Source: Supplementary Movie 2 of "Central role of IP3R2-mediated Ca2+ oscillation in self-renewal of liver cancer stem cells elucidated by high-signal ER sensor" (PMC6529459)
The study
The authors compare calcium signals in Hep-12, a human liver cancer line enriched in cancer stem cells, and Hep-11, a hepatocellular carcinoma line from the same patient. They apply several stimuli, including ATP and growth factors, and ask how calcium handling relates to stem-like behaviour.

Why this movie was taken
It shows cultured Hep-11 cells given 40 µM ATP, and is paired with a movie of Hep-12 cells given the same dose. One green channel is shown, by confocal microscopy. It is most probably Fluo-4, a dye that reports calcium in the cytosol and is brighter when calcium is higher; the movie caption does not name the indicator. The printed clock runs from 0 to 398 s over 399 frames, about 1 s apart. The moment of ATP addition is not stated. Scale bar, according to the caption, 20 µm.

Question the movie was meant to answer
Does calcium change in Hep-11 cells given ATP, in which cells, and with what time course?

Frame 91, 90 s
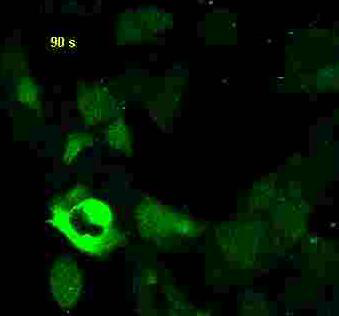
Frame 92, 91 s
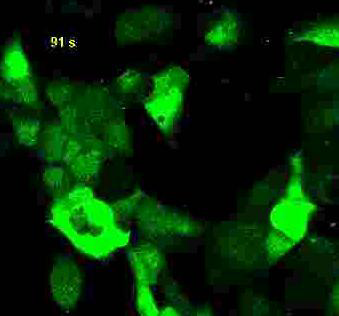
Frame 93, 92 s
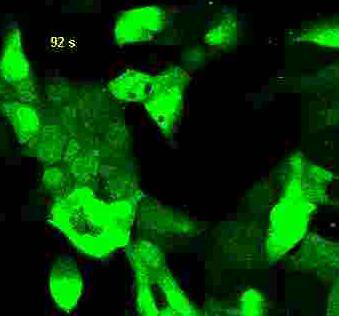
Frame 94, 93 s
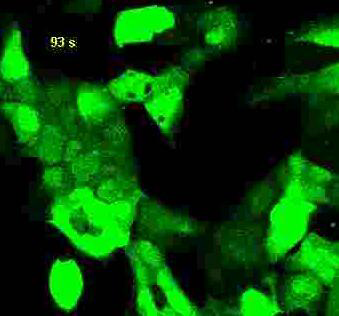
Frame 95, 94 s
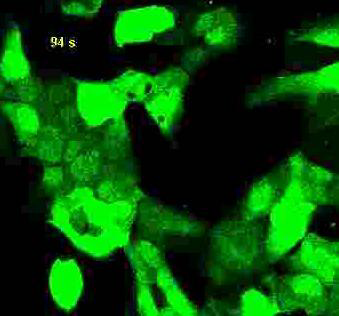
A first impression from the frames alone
First cell to raise calcium is among the last to fire fully: a ten-second subthreshold plateau starting from one pole. Frames: the taper brightens from about 84 s and doubles by 88 s, before any other clear rise. The cell then holds a partial rise while the ring beside it and many other cells saturate at 89-94 s. It fires only at 95-99 s, filling from mid-body toward the ring. Established: IP3 receptors can give local release that does not regenerate until calcium and IP3 pass a threshold. Inference: the taper may concentrate receptors or sensitive stores, while the cell body is poorly excitable or heavily buffered. Alternatively, the large cell beyond the taper, which fires at about 95 s, supplies the final trigger. Being most sensitive locally yet least excitable as a whole cell is not explained by a simple arrival order of ATP.

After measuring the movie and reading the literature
A cell's tip brightens early, then waits
In one liver cancer cell in a movie of cells given ATP, the narrow end brightened about five seconds before any strong response in the field, the whole cell lit up fully only among the last, just after its neighbour, and the same end slowly brightened again minutes later.

This is one cell in one movie. Whether its narrow end and its body belong to the same cell was tested and not settled, and no drug, staining or second colour is available to test a mechanism.

The observation holds. In the elongated cell beside the ring, the narrow end begins to brighten at 84 s and has about doubled by 88 s, when most cells are still at rest. The gain is largest at the tip and fades along the cell: +73, +38, +15 and +6 units. In the body it is too weak to pass a strict onset test, so the early event belongs to the taper. The cell then waits. It passes half-maximum at 94.8 s in the taper and 97.3 s on the ring side, when four fifths of sites in the field already have. Of 29 regions measured, only this taper and one dim, noisy region hold a partial rise for five seconds or more.

The explanation is less secure. The full rise starts near the taper and runs toward the ring, about half a second after the large neighbour. A trigger from that neighbour fits, but it is a single event sampled once a second. The first frame of the upstroke matches the early pattern only weakly, so the foot did not simply grow into the wave.

Two findings complicate the threshold story. The tip pattern comes back: by 384-399 s its profile matches the early one (r=0.988 along a line, 0.938 across pixels), without the cell firing again, and no other measured region shows a comparable return. A weak drift of similar shape also precedes 84 s. And near 200 s the tip is at or below baseline while the body is about three times its own, which a freely mixed cytosol would not readily hold (inference). A separate compartment, an overlapping process, or a local shape change remain possible.

In the Hep-12 movie one tapered cell also lights process first, with a partial rise in the body for about 4 s; nearly all other sites rise within one frame.

The paper describes smooth whole-cell Hep-11 transients, and none of the figures I opened for ATP responses shows position within a cell. Local release before a global signal, from fixed sites, is well known. I put a genuine local calcium foot, followed by a separately triggered wave, at about 45%. Receptor clustering, buffering and poor excitability are untested.

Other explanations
1) Tip and body are separate compartments or overlapping cells (about 30%). FOR: tip at or below baseline while body is about 3x at 180-220 s; two-component fit gives unrelated time courses; late return confined to the taper; weak match of upstroke to foot. AGAINST: fall spans about 24 px against about 5 px at the ring-side edge; upstroke continuous along the cell; body weakly shares the foot (this could also be blur).
2) Local shape, focus or dye change (about 15%). FOR: bright spot at x=184-186 from the start; slow drift and late return of similar shape. AGAINST: jump within 2-4 s; no shift in neighbours; little width change.
3) Compression artefact (under 5%): persists over many frames and tens of pixels. The dark gap at x=204-215 does show block steps and was not used.
4) Order of ATP arrival alone (about 5%): a linear arrival plane explains 13% of half-rise variance; adjacent cells did not rise at 84 s.
Separate question, the final trigger: contact or ATP from the neighbour fits the order 94.2, 94.8, 97.3 s (about 50%). This is one event at 1-s sampling; coincidence or the cell's own threshold is not excluded.

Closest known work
Nearest opened: PMC7253181 (passages): IP3-receptor puffs occur in the rising phase of global signals, followed by a diffuse mode; cites Bootman and Marchant for this. Same: local release before a global rise. Differs: brief puffs in HEK cells, no 10-s polar plateau.
PMC8302619 (opened, passages): a licensed subset of IP3 receptors starts signals; notes acinar signals beginning at the apical pole. Same: fixed start site. Differs: HeLa, mechanism tested.
PMC4250053 (not opened, search opening): hepatocyte InsP3 receptors apical, epithelial waves begin there. Same: polar start, liver. Differs: primary polarised cells.
PMC5514908 (not opened, search opening): ATP calcium responses in liver cancer lines through P2Y11; nothing subcellular in the opening.
Left as new: only the combination in one cell of first local rise, late full rise, and later return of the same tip pattern without firing. Not found in the searches made, which were few and match only titles and abstracts.

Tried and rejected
Global shift or focus change: two other cells did not shift. Arrival order: R2 0.13. Duplicate frames: none. 'Body equally early': rejected; it gains 15-20% and fails the strict onset test. Profile match as a trivial effect of cell shape: rejected, since the foot does not match the baseline profile (r=-0.47); correlations at 100-280 s are negative because the body is bright or clipped and are not evidence either way. Overlapping cells: decay map, edge sharpness and component fit did not decide. The component fit omits 91-204 s; lines across that gap are not data. Dark-gap hits discarded as block artefacts. Dating ATP from figure arrows: too imprecise.

